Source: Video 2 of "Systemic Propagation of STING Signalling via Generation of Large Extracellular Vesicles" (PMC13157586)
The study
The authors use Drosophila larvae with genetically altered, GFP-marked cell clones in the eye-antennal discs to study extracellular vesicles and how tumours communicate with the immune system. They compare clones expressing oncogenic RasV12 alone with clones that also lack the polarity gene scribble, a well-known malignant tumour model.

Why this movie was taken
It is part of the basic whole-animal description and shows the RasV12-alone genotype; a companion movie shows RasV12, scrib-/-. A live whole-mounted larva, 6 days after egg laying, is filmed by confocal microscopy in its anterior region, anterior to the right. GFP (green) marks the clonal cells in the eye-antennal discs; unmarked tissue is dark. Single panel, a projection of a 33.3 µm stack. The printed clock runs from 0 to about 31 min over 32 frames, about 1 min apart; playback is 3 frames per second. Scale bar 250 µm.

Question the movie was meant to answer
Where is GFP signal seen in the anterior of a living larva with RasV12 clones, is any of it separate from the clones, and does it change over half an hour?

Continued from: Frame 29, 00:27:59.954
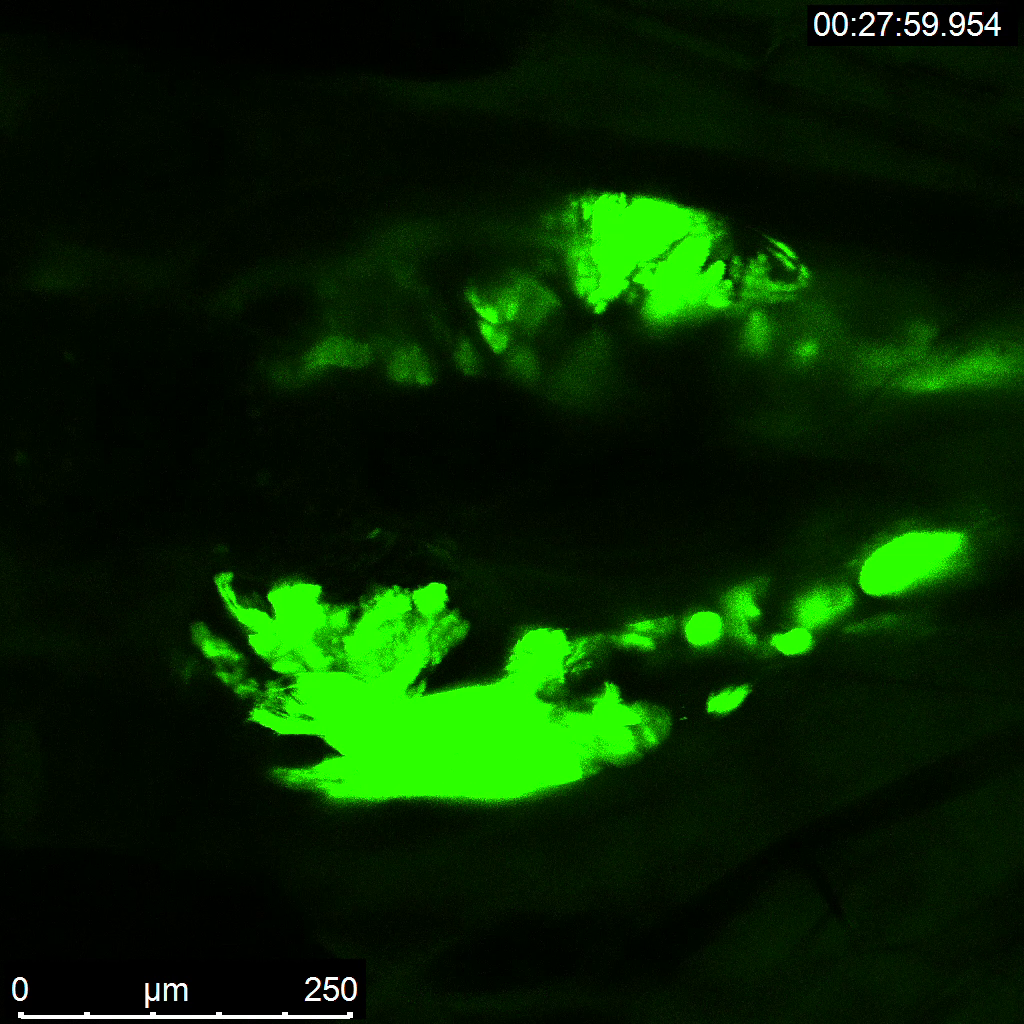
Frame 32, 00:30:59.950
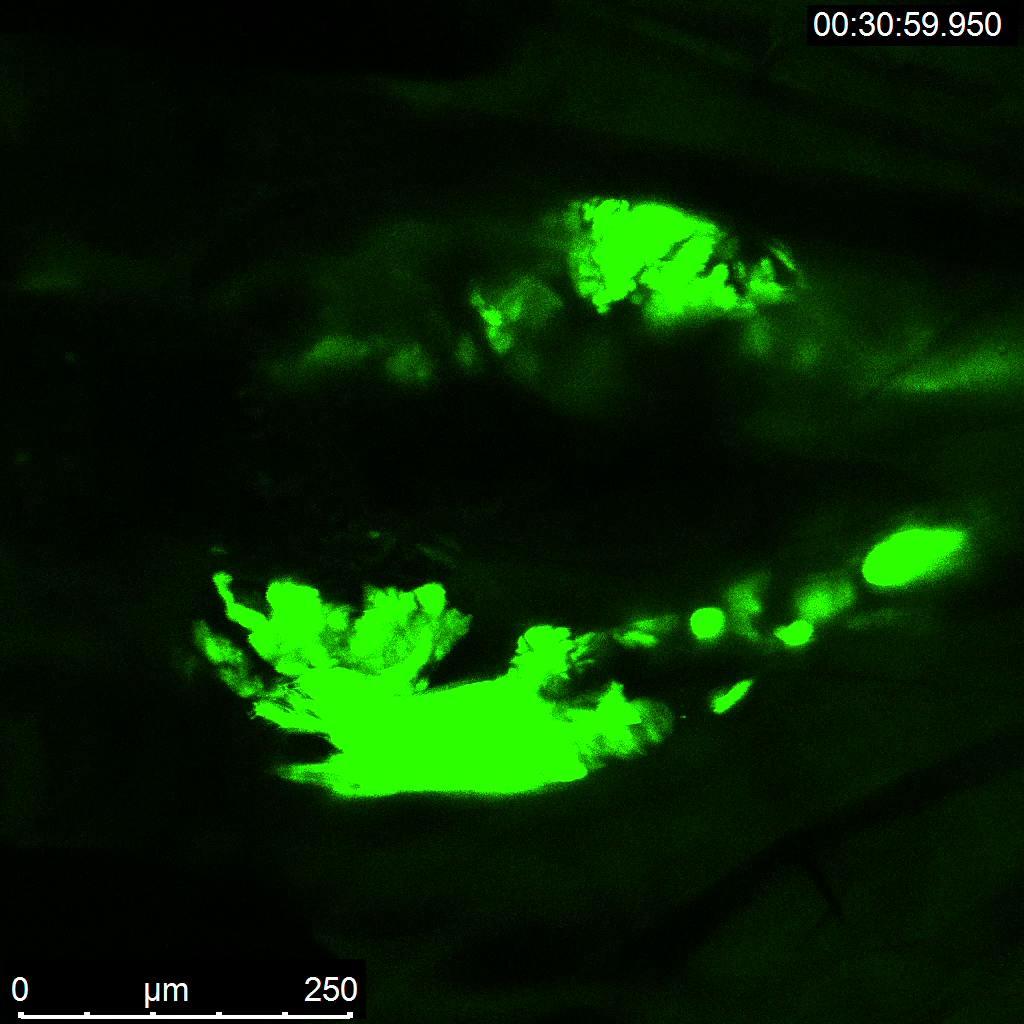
The RasV12 clones end the half hour in the same two chains, with the larva still gently shifting them in depth. The small clones ahead of one main mass dim mainly in the last minute, while tissue at the mass's front edge brightens. Over the three minutes, most of the opposite chain shifts toward the midline by about 3–4 µm, while the fan of strands behind it hardly moves, as local flexing of the disc would do. Its lateral fleck narrows into a slanted sliver but keeps its place beside the chain, probably a flat clone or piece of tissue turning edge-on.

The tiny streak ahead of that mass is again a point in nearly the same place, which favours refocused, attached material over something drifting away. The midline speck and faint medial flecks also persist. The midline speck has stayed within about 3 µm since 12 minutes although both masses slid several micrometres forward, so it is probably fixed to something other than the discs.

Across the movie, a little GFP-like signal lies apart from the main clones, but no dispersal or release is visible. That fits clones remaining within the discs, though it cannot exclude vesicle release below this resolution or hidden by saturation.

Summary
RasV12 drives clone growth within the eye-antennal discs, which hang in hemolymph between the brain and the muscle-driven mouthparts. In this living larva, the clones formed two bilateral chains, each with a large mass and rounded islands further forward, and kept that arrangement throughout. The discs slid inside the animal: both chains moved forward by 7–12 µm in the first four minutes while the body wall beside them stayed almost still, and the smaller mass drifted on to roughly 30 µm. Brief jerks of a few micrometres near 10 and 15 minutes reversed, at least in the larger mass, within a minute. Islands seemed to merge during several such movements, but the isolated fleck also lengthened in some of the same frames, so this is mostly movement during the scan. From start to end the body wall brightened about threefold and posterior cell edges sharpened, while front clones faded, most clearly from 10 minutes. This suggests a slow change in imaged depth beneath the reversible rocking; some bleaching cannot be excluded. At 25–28 minutes two small clones again brightened and dimmed. Growth, invasion or dispersal was not seen, and half an hour is short for the first two.

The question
The movie answers this partly. GFP lies mainly in two bilateral groups of clones, with dimmer, deeper tissue behind the smaller mass. Some signal appears separate: a roughly 30 µm lateral fleck from 0 minutes, a midline speck emerging from about 6 minutes, and faint flecks medial to the larger mass by 20 minutes. The lateral fleck moves with its chain and is probably a clone or attached tissue. The midline speck did not share the discs' forward drift and appeared as the body wall came into view, so it is probably something fixed outside the discs: a hemocyte, debris or autofluorescent tissue. None of these is seen leaving a clone, and apparent brightness changes mostly fit changing depth. In the companion RasV12, scrib-/- larva, the same search for compact bright puncta finds about 60 at the start and over 120 at the end, against fewer than ten here. That fits more dispersed GFP in the malignant genotype, but it is one larva each, at 10 and 6 days, with unknown relative exposure. Single vesicles are below this resolution.

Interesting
The faint medial flecks brighten about fivefold after 16 minutes while staying in place near the larger mass. They may be attached hemocytes that took up clonal GFP, but confidence is low because nearby tissue was coming into focus. A hemocyte marker in a second channel, with GFP-negative larvae as controls, would test this.

Several anterior clones look smooth and rounded, one nearly circular at 24 and 31 minutes. In other work, small RasV12 clones round up into cysts, and RasV12 appears to raise actomyosin contractility where mutant and wild-type cells meet (PMC5282066). The same could apply here, with moderate confidence, since optical sectioning can also round an outline. Compare them with GFP-only clones, stain junctions and myosin, and cut the boundaries by laser.

The larger mass has a fan of tapered strands along its posterior-medial border, sharpest at 24–31 minutes. They could be folded epithelium, photoreceptor axons or labelled optic-lobe tissue, with low confidence in any one. Dissected discs attached to the brain, stained for Elav, Chaoptin and a basement-membrane marker, would distinguish these and reveal any invasion.

